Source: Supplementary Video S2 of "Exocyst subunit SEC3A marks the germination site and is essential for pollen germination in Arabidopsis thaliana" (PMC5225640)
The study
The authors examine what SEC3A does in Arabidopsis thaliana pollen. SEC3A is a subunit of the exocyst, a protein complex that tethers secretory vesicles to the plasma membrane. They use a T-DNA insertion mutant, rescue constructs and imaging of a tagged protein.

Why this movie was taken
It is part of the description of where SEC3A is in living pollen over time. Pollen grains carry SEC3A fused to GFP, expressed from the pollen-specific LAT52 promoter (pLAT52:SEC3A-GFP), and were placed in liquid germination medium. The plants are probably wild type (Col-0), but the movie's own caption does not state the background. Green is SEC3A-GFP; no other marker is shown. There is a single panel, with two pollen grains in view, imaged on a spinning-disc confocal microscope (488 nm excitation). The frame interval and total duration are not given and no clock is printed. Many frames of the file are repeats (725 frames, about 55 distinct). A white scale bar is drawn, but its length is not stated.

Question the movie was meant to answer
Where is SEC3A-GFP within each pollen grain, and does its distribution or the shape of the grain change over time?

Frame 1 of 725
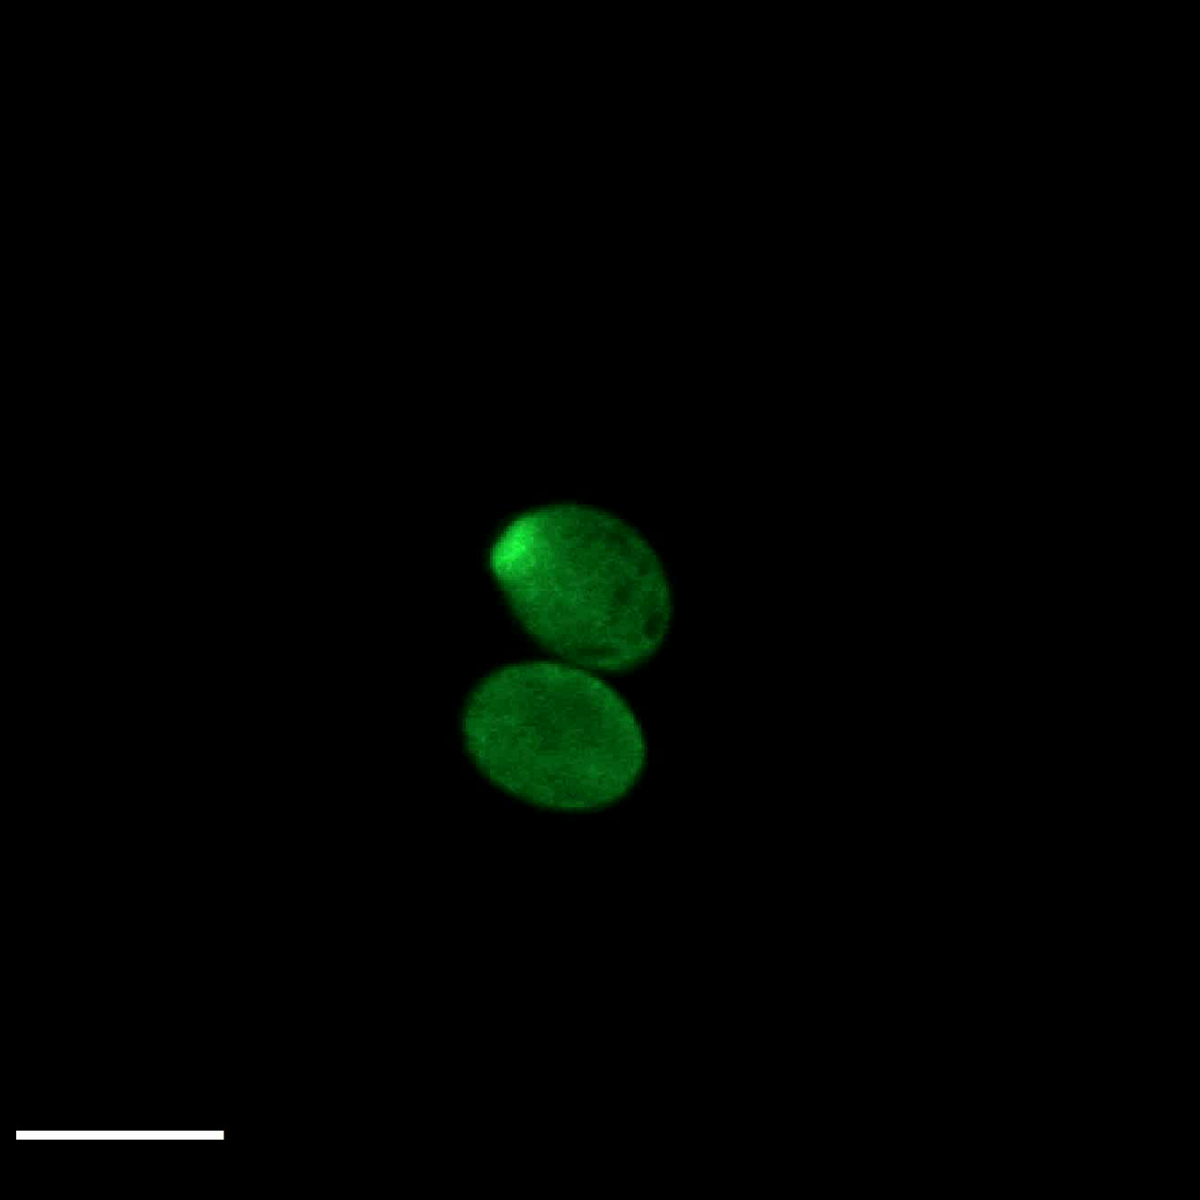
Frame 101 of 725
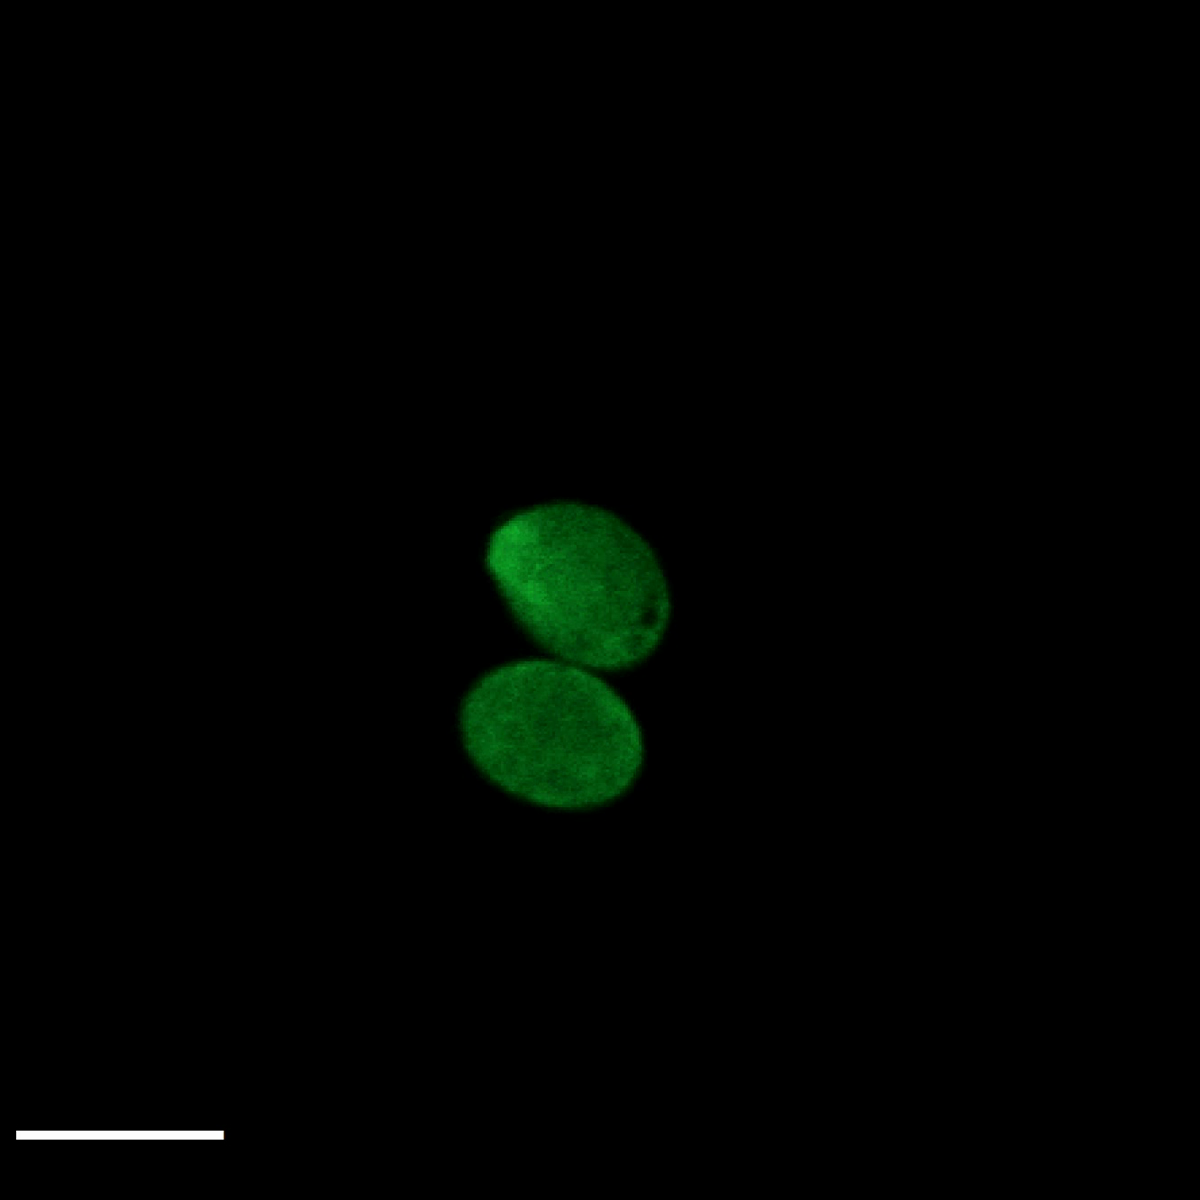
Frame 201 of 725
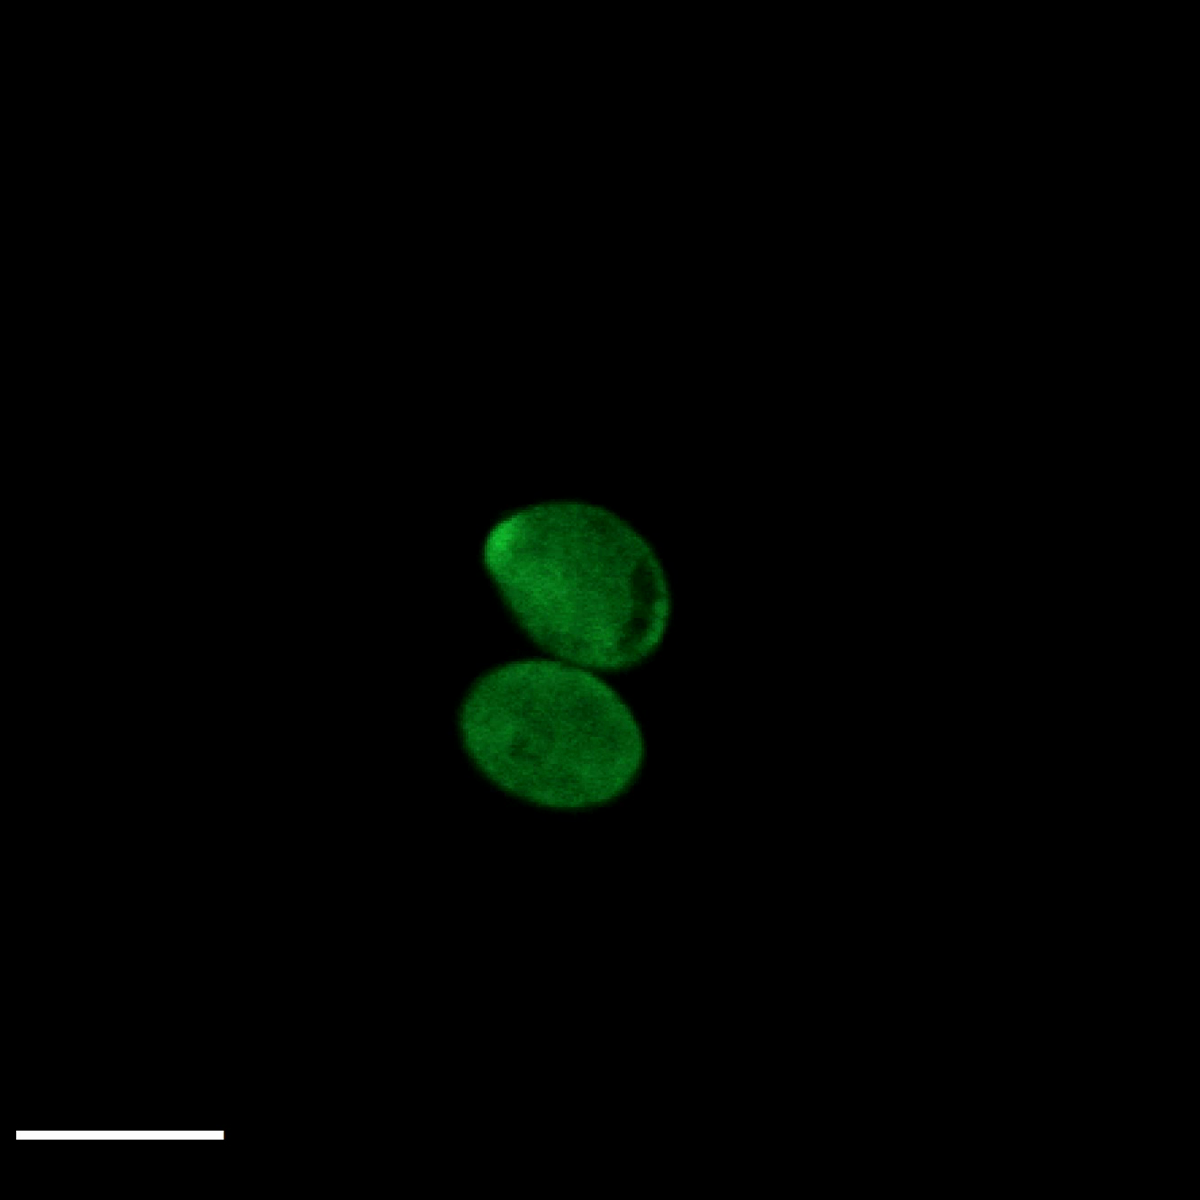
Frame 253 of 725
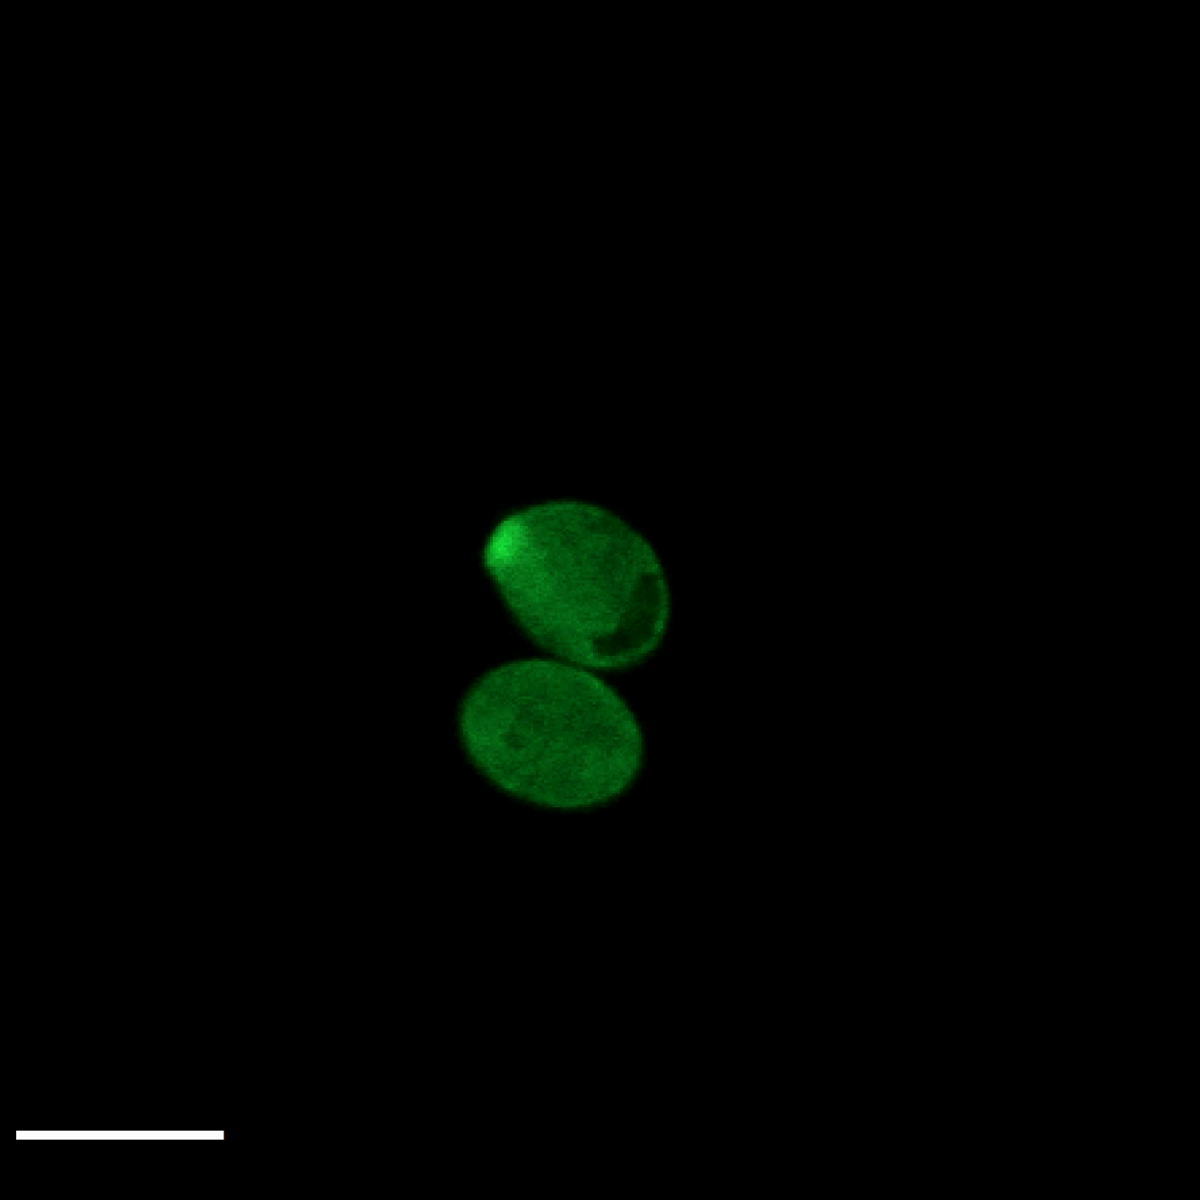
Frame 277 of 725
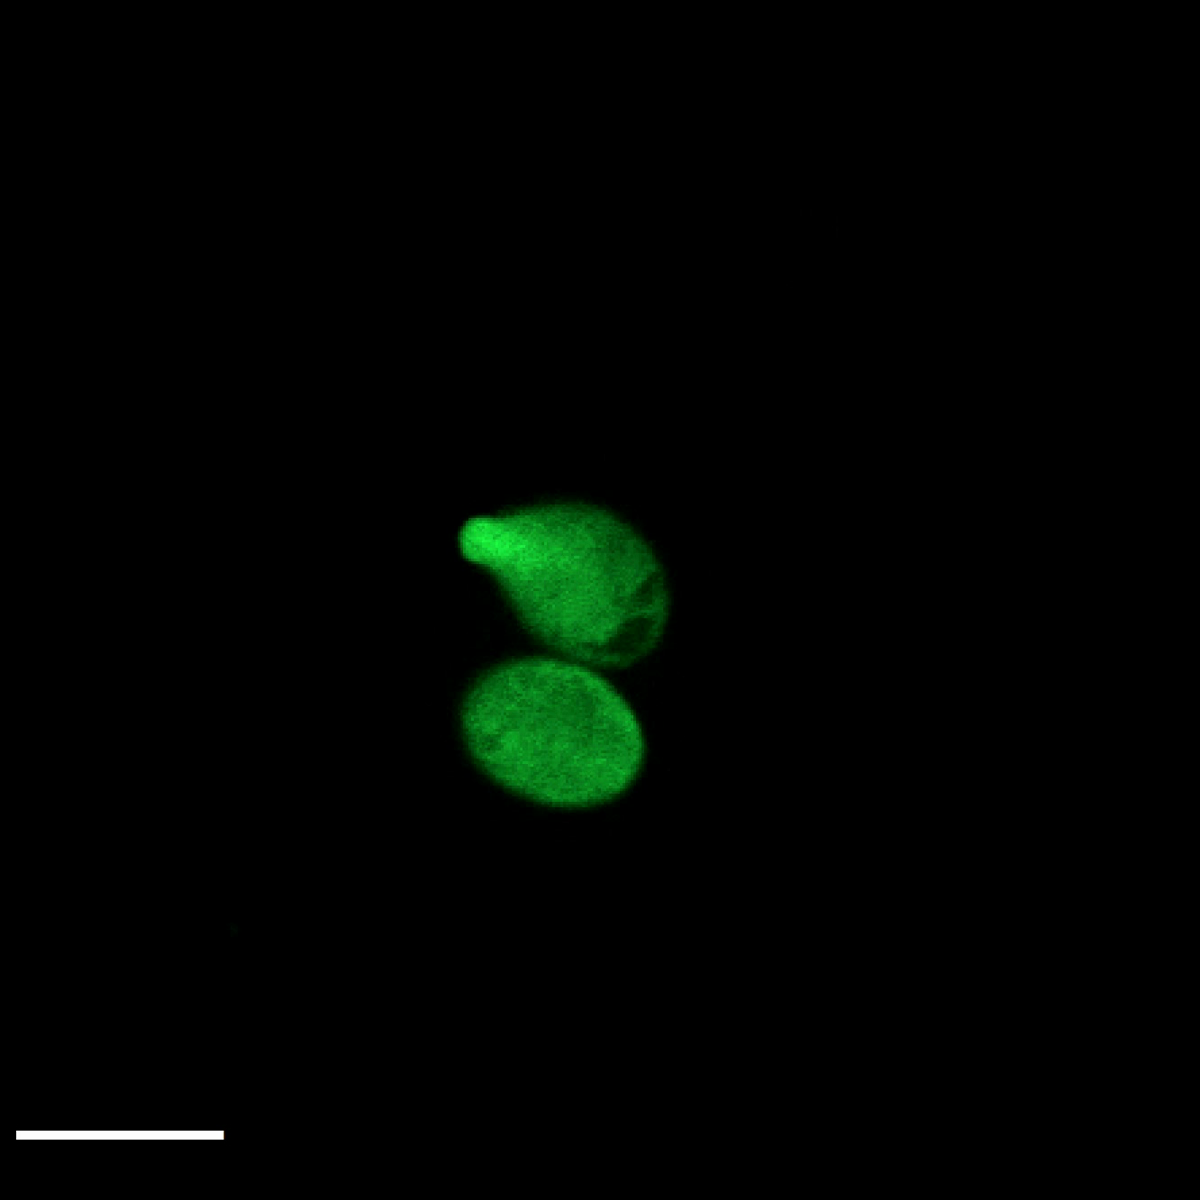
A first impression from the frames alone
SEC3A marks one pole well before outgrowth, and the tube later appears exactly there. Seen: SEC3A-GFP is enriched at a single end from frame 1 through frame 253 with no clear bulge, and the short tube at frame 277 sits at that same end. The neighbouring grain has no cap and never germinates. Established: exocyst tethers secretory vesicles, and Arabidopsis pollen must choose a germination site. Inference: recruitment of this subunit is part of site selection or of preparing the wall, not only a consequence of tip growth. Limits: one grain, no cytosolic reference, and the emergence itself was not recorded.

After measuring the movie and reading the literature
Vesicle-tether protein marks where the pollen tube emerges
In one pollen grain a vesicle-tethering protein is concentrated at one end from the first image and the tube later appears at that end, as the paper itself reports; whether the protein chooses that site is not tested by this movie.

The causal claim comes first because it is the part that fails to be tested: nothing here shows that SEC3A helps choose the germination site. That would need the moment of polarisation, many timed grains and a free-GFP reference, and none was found in the movies, text or figures opened.

What is seen is simple. In the one grain that germinates, SEC3A-GFP is brightest at one end in 11 of 11 distinct images before the tube, at 142-157 degrees around the grain, and the tube is then found at 156 degrees. The cap is 1.58-2.02 times the grain median; the single neighbour, which does not germinate, reaches at most 1.34. The cap's direction holds at four thresholds.

Three measurements narrow the reading. The end is already tapered at frame 1, and the grain lengthens by a few pixels before the tube while the neighbour stays the same, so the movie shows a persisting mark on a chosen pole. The maximum lies 1-2 um inside the edge, a cone and not the cortical line of Figure 4B, so collected vesicle-rich cytoplasm may carry much of it. And the cap is not steady: at frame 101 it exceeds the brightest other region by only 1.08. Emergence falls in a jump between 251 and 277, where the neighbour brightens 1.6-fold.

In the other movies the cap is present in the one grain of S1, 1.59-1.97 times the rest, but no tube forms; S3 starts with a grown tube. Cap followed by tube is thus 1 grain in all.

The paper reports this as its title, and its text states recruitment before any change of shape, oscillation during emergence, and a role in site selection or establishment. Its stills support the mark: a line at the bulge in 2 of 2 wild-type and 1 of 1 pip5k4 grains and none in 2 of 2 earlier grains. Yet both wild-type grains already have an altered outline, and in stained grains the signal is mainly throughout the grain, so 'before any visible change' is weakly shown.

Counted studies of other proteins show the same kind of early mark: ARO1-GFP in 25 of 30 grains, and GEF8, GEF9 and GEF11 in two phases. The dip and recovery here, 1.69 to about 1.3 to 1.56 of the neighbour, resembles these, but S1 shows only one rise and fall. The observation is confirmed, ordinary and already in print.

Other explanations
1. The cap is mostly vesicle-rich or organelle-poor cytoplasm collected at the pole, with SEC3A-GFP riding along (about 40% as the main content of the signal here; compatible with the best explanation). For: subapical cone, dark vacuole-like areas at the opposite end, 1.08 at frame 101. Against: in 10 of 11 images the pole exceeds the brightest rest of the grain by 1.28-1.98; thin cortical line in Fig. 4B. Missing test: free GFP. 2. Consequence of polar growth already under way, not preparation for it (about 40%). For: taper at frame 1 and slight lengthening before the tube. Against: the cap is strongest before that lengthening. Missing test: frames before polarisation. 3. Focus or thickness at a tapered end (about 10%): the neighbour is steady and a narrower end should be dimmer, but a tilt of the grain could alter both cap and length; no z-stack. 4. Splice of different grains (under 3%): position, neighbour shape and dark areas continue across the jump.

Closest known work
Nearest: PMC5225640 (opened; source), same protein, movie and claim; it gives no numbers for the cap and does not mention the early taper in S2. PMC4404733 (opened passages): ARO1-GFP on vesicles peaks under the future tube site in 25 of 30 grains shortly before germination, half with two peaks, and a vacuole arises opposite the site; different protein, timed, counted. PMC12043234 (opened passages): GEF8, GEF9 and GEF11 accumulate at the future site within 15 min before emergence and again at growth start, GEF12 does not; upstream signalling proteins. PMC7859277 (opened passages): review citing the source and Bloch 2016 (not opened), multiple tips on SEC3A overexpression. Left as new: only the measured values for one grain.

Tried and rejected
Bleaching or gain as the cause of the cap: rejected by the neighbour. Lengthening as a threshold effect: a change of 5-10 px to the maximum persists at four thresholds, neighbour 3 px or less; my earlier '5-7 px' for the tip included drift and is replaced. Saturation: 5 pixels at 250 or above in the tube image. Two-phase signal repeated in S1: not found. Earlier statement that the neighbour's brightest direction has no preference: corrected, it is on the right side in 8 of 11 images. First view was cropped in the wrong place and is not used.

